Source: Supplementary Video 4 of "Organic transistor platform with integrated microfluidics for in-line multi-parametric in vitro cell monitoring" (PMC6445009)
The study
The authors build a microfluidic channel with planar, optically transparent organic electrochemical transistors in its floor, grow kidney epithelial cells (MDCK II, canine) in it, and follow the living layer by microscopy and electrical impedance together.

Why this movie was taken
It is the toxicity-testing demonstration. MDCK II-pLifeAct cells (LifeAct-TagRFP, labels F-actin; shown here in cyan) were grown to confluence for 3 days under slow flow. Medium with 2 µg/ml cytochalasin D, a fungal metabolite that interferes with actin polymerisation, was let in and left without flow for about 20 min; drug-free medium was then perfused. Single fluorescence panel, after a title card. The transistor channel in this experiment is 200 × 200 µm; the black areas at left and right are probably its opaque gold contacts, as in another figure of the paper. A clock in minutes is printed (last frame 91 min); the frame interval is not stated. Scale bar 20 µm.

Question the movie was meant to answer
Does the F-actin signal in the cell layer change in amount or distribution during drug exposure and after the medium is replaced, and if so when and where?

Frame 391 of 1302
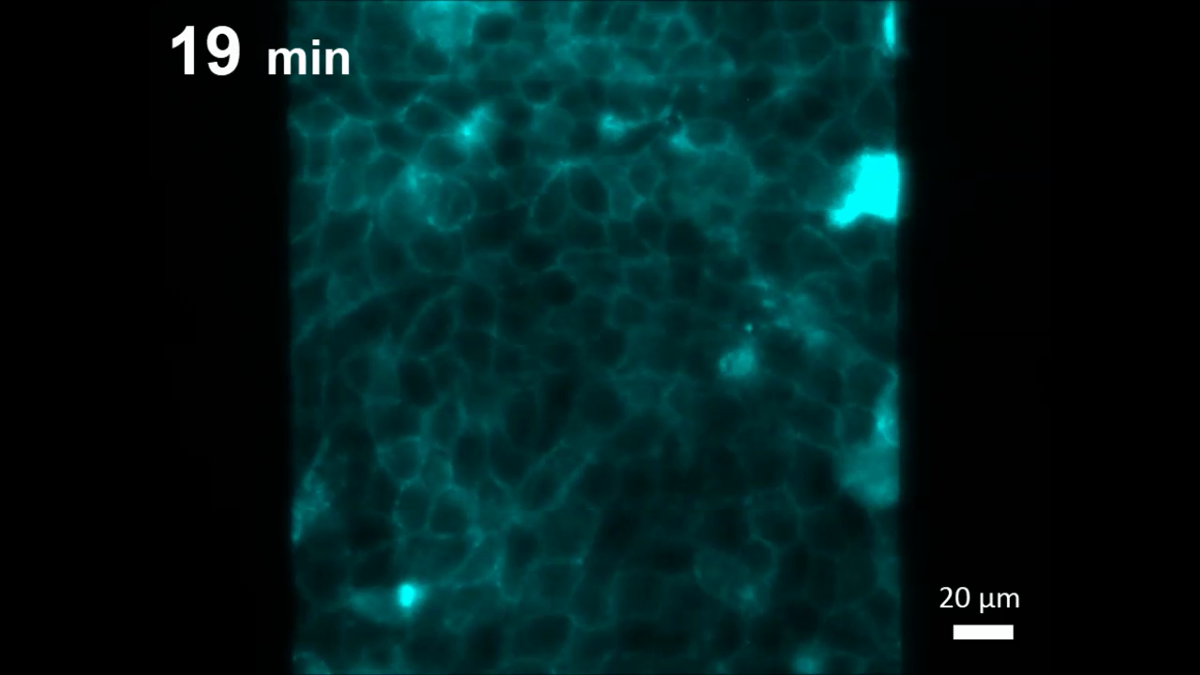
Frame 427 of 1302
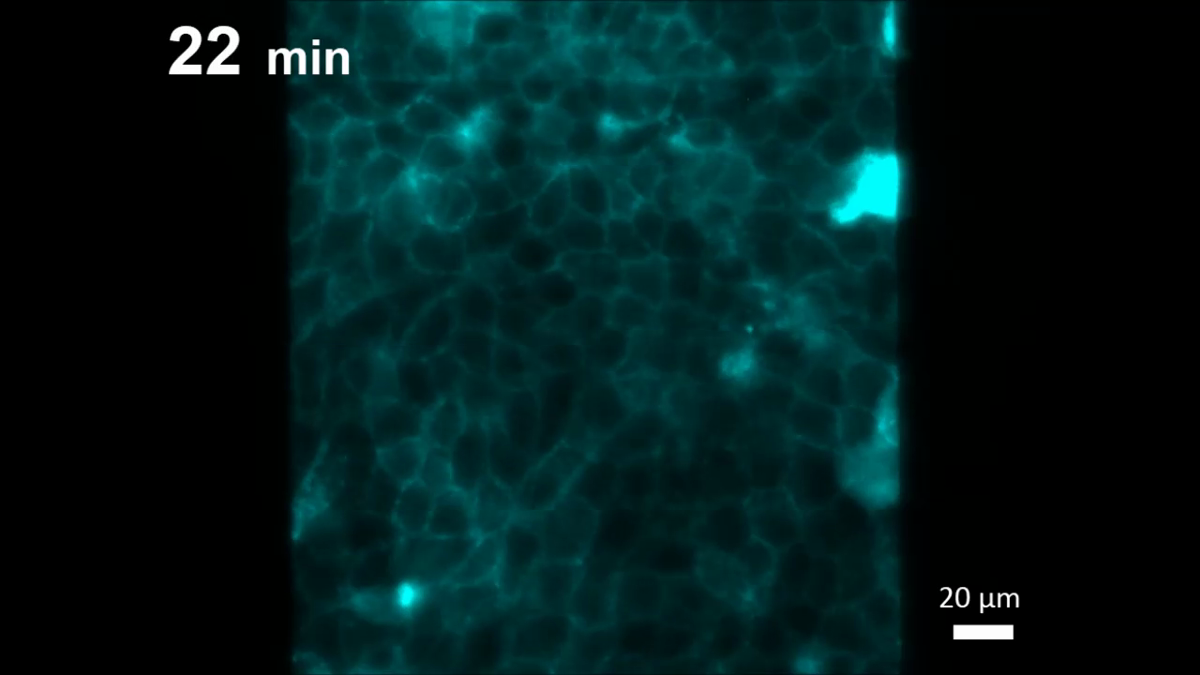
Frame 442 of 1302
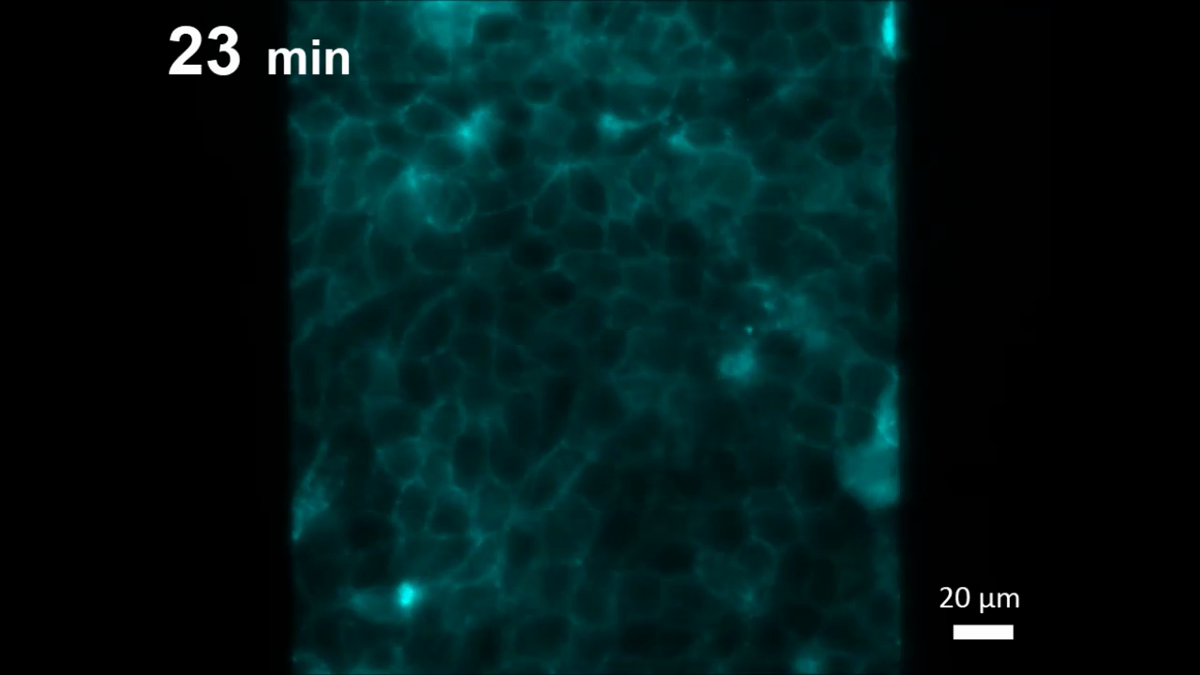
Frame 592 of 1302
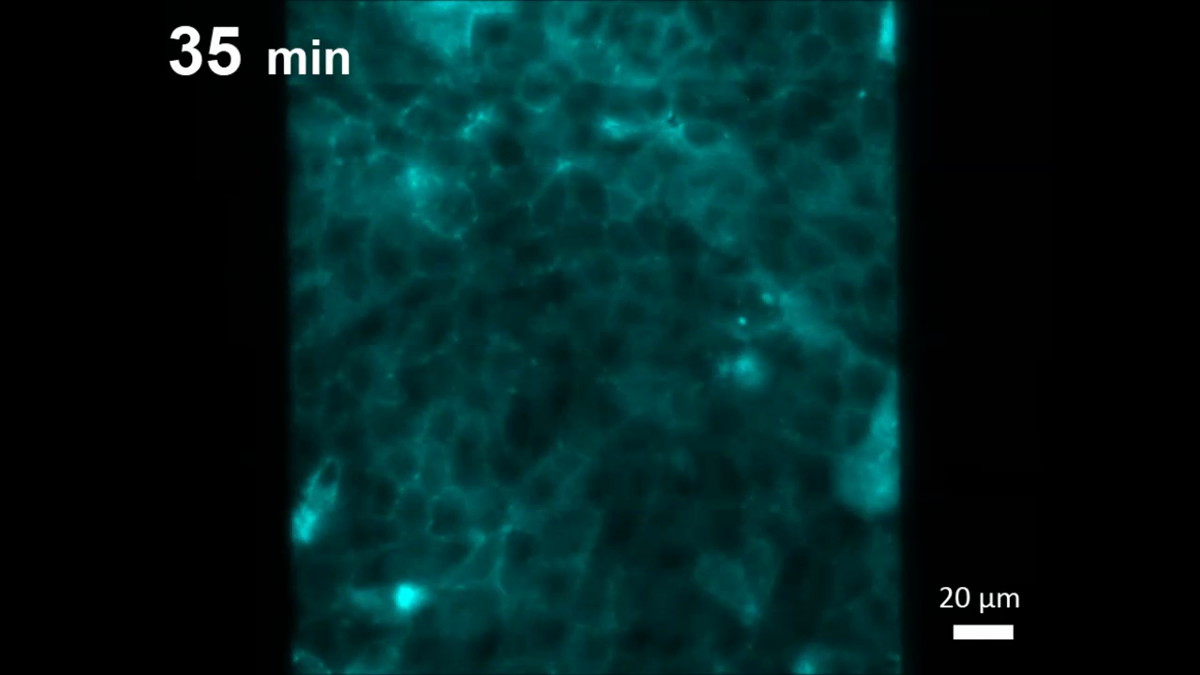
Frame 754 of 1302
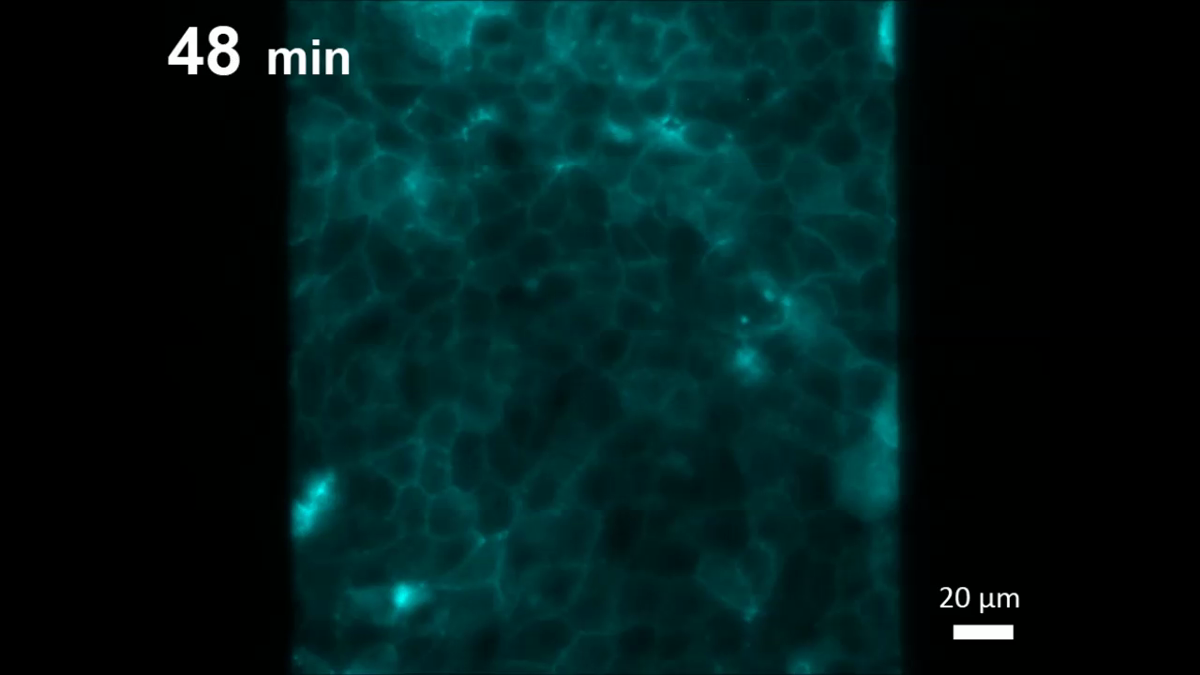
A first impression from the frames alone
Actin break-up begins only after the 22-23 min disturbance and starts reversing about 15 min later, a poor fit to a simple 20 min drug pulse. Borders are connected at 22 min. The brightest cell vanishes by 23 min. Fading and beading spread from about 26 min, and lines rejoin from about 39-41 min. If static exposure began near 0 min, most cells tolerated about 4 µM cytochalasin D for 20 min and their belts broke only around washout. Slow diffusion into still medium, or shear acting on already weakened belts, could explain that. If drug entered at 22-23 min, recovery starts slightly before the planned end of exposure. Either the drug reached the cells unevenly in this channel or the actin response is out of step with the fluid switch.

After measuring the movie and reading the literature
Actin borders fray as drug is washed out
In one film of a kidney cell sheet, actin lines between cells became clearer during the first minutes of an actin-disrupting drug while electrical resistance collapsed, then faded and beaded in all or nearly all of 16 areas around the switch to fresh medium, and became clear again only about half an hour later.

Two tests decide the cause here and neither can be run: flow without drug, and drug without washout. None of the movies opened provides them. What follows is one field in one run.

Cytochalasin D should weaken the actin belts joining kidney epithelial cells. The first reader saw the belts break at 22-26 min and found that a poor fit to a 20 min pulse. The fraying is real. Between 22 and 32 min border contrast and absolute line strength fall in 16 of 16 tiles, and the signal becomes more spot-like in 15 of 16. Traced border pixels still carrying a line drop from 1.00 to 0.83, and from 0.90 to 0.75 on an independent trace. Defocus does not mimic this: enough blur leaves 2-9 beads where the movie has 63. Added haze copies the loss of contrast but not the beading. Still, diffuse light rises in every tile, so part of the fading is not loss of lines.

Three details of the claim change. Beads already multiply under drug, from 18-28 to over 100 by 20-22 min. The reversal is two-part: beading relaxes by 40 min in 15 of 16 tiles, close to the claimed time, but contrast has risen in only 9 of 16 by 56 min, and in all by 70. And contrast is already slightly down at 23 min.

The timing has an answer in the paper. Fig. 5a marks drug just after 6.5 min and fresh medium just after 24 min, so neither of the reader's schedules holds and the pulse was about as planned. Resistance drops to 38% by 13 min, then again to 22% by 34 min after fresh medium. The fraying accompanies that second dip, which the authors attribute to the initial perfusion acting on weakened cells. Their stills, at 0, 20 and 70 min, skip it. Shear is plausible but unproven: bead formation before the switch, the first fall 1-2 min before the plotted arrow, and the absence of displacement leave slow drug action open.

What may be new is that actin appearance and electrical tightness disagree. From 7 to 13 min resistance collapses while border lines strengthen in 16 of 16 tiles; from 34 to 56 min resistance doubles while contrast hardly changes. The early half is fragile, because a 2 px blur of the 13 min image nearly gives the 7 min image, so improving focus could explain much of it. The nearest other paper opened, PMC3675542, pairs the same drug with impedance but only fixed actin images and no dip at washout.

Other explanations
1) Slow drug action, independent of flow, about 30%. For: beads rise from 10-13 min; the fall starts by 23.0 min, before the arrow. Against: border contrast rises in 16 of 16 tiles up to 21.8 min. Needs a no-washout control; cannot be run.
2) Rebound during washout, about 10%. For: diffuse signal rises in 16 of 16 tiles. Against: resistance falls then; tile displacements are small (interquartile range about 1 px).
3) Focus drift as main cause of fraying, about 5%. Blurring the 22 min image to the 35 min contrast (sigma 2.5-3 px) leaves 2-9 spots and ratio 0.11; observed 63 and 0.139. For it: gold-edge widths grow (left 4.7 to 5.7, right 4.5 to 5.0 px), so a small part is possible.
4) Haze alone, about 7%. Adding 12-16 counts reproduces the contrast loss (0.051-0.047) but not the ratio (0.117-0.118 against 0.139), and absolute ridge falls. Haze is a large part of the fading.
5) Uneven drug arrival, under 5%. Resistance of this channel has fallen by 13 min, no front.
6) Drug entry at 22-23 min, about 3%. Contradicted by the Fig. 5a arrows.

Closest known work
PMC6445009 (opened; source): same run; second resistance dip after fresh medium and the shear idea are there, the actin fraying is not.
PMC3675542 (opened; nearest other paper): endothelial cells on transparent electrodes, 3 µM cytochalasin D; resistance falls at once and rises abruptly when medium is replaced; fixed actin images before and after drug. Same: optical plus electrical readout of drug and washout. Differs: endothelium, no live actin, no dip reported at washout.
PMC4847871 (abstract only): 30 min cytochalasin B gathers cortical actin into patches in fibroblasts and muscle cells; no junction belts or washout timing in the abstract.
PMC4712781 (abstract only): plectin-deficient endothelium is less resilient to fluid shear; genetic, no drug.
Left as new: the minute-by-minute actin time course of one run, set against its resistance curve. Ten searches of open titles and abstracts found no equivalent; older non-open work on cytochalasin and tight junctions could not be read.

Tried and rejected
First regions and first gold-edge fit used wrong channel edges; redone in a check. Gaussian fits to bright dots as focus marks were unstable; replaced by blur and haze simulations. A combined analysis returned no output; redone as checks. No spatial front, no bulk displacement. Steps at about 4 min spacing follow the codec refresh and were not read as events; the bead-ratio jump from 23.0 to 23.8 min falls on one. My first report said 10 and 11 of 16 tiles for the half-fall and half-rise windows; the printed list gives 11 and 12. From 70 to 91 min contrast falls while resistance rises (rho -0.79, 7 points); unexplained.

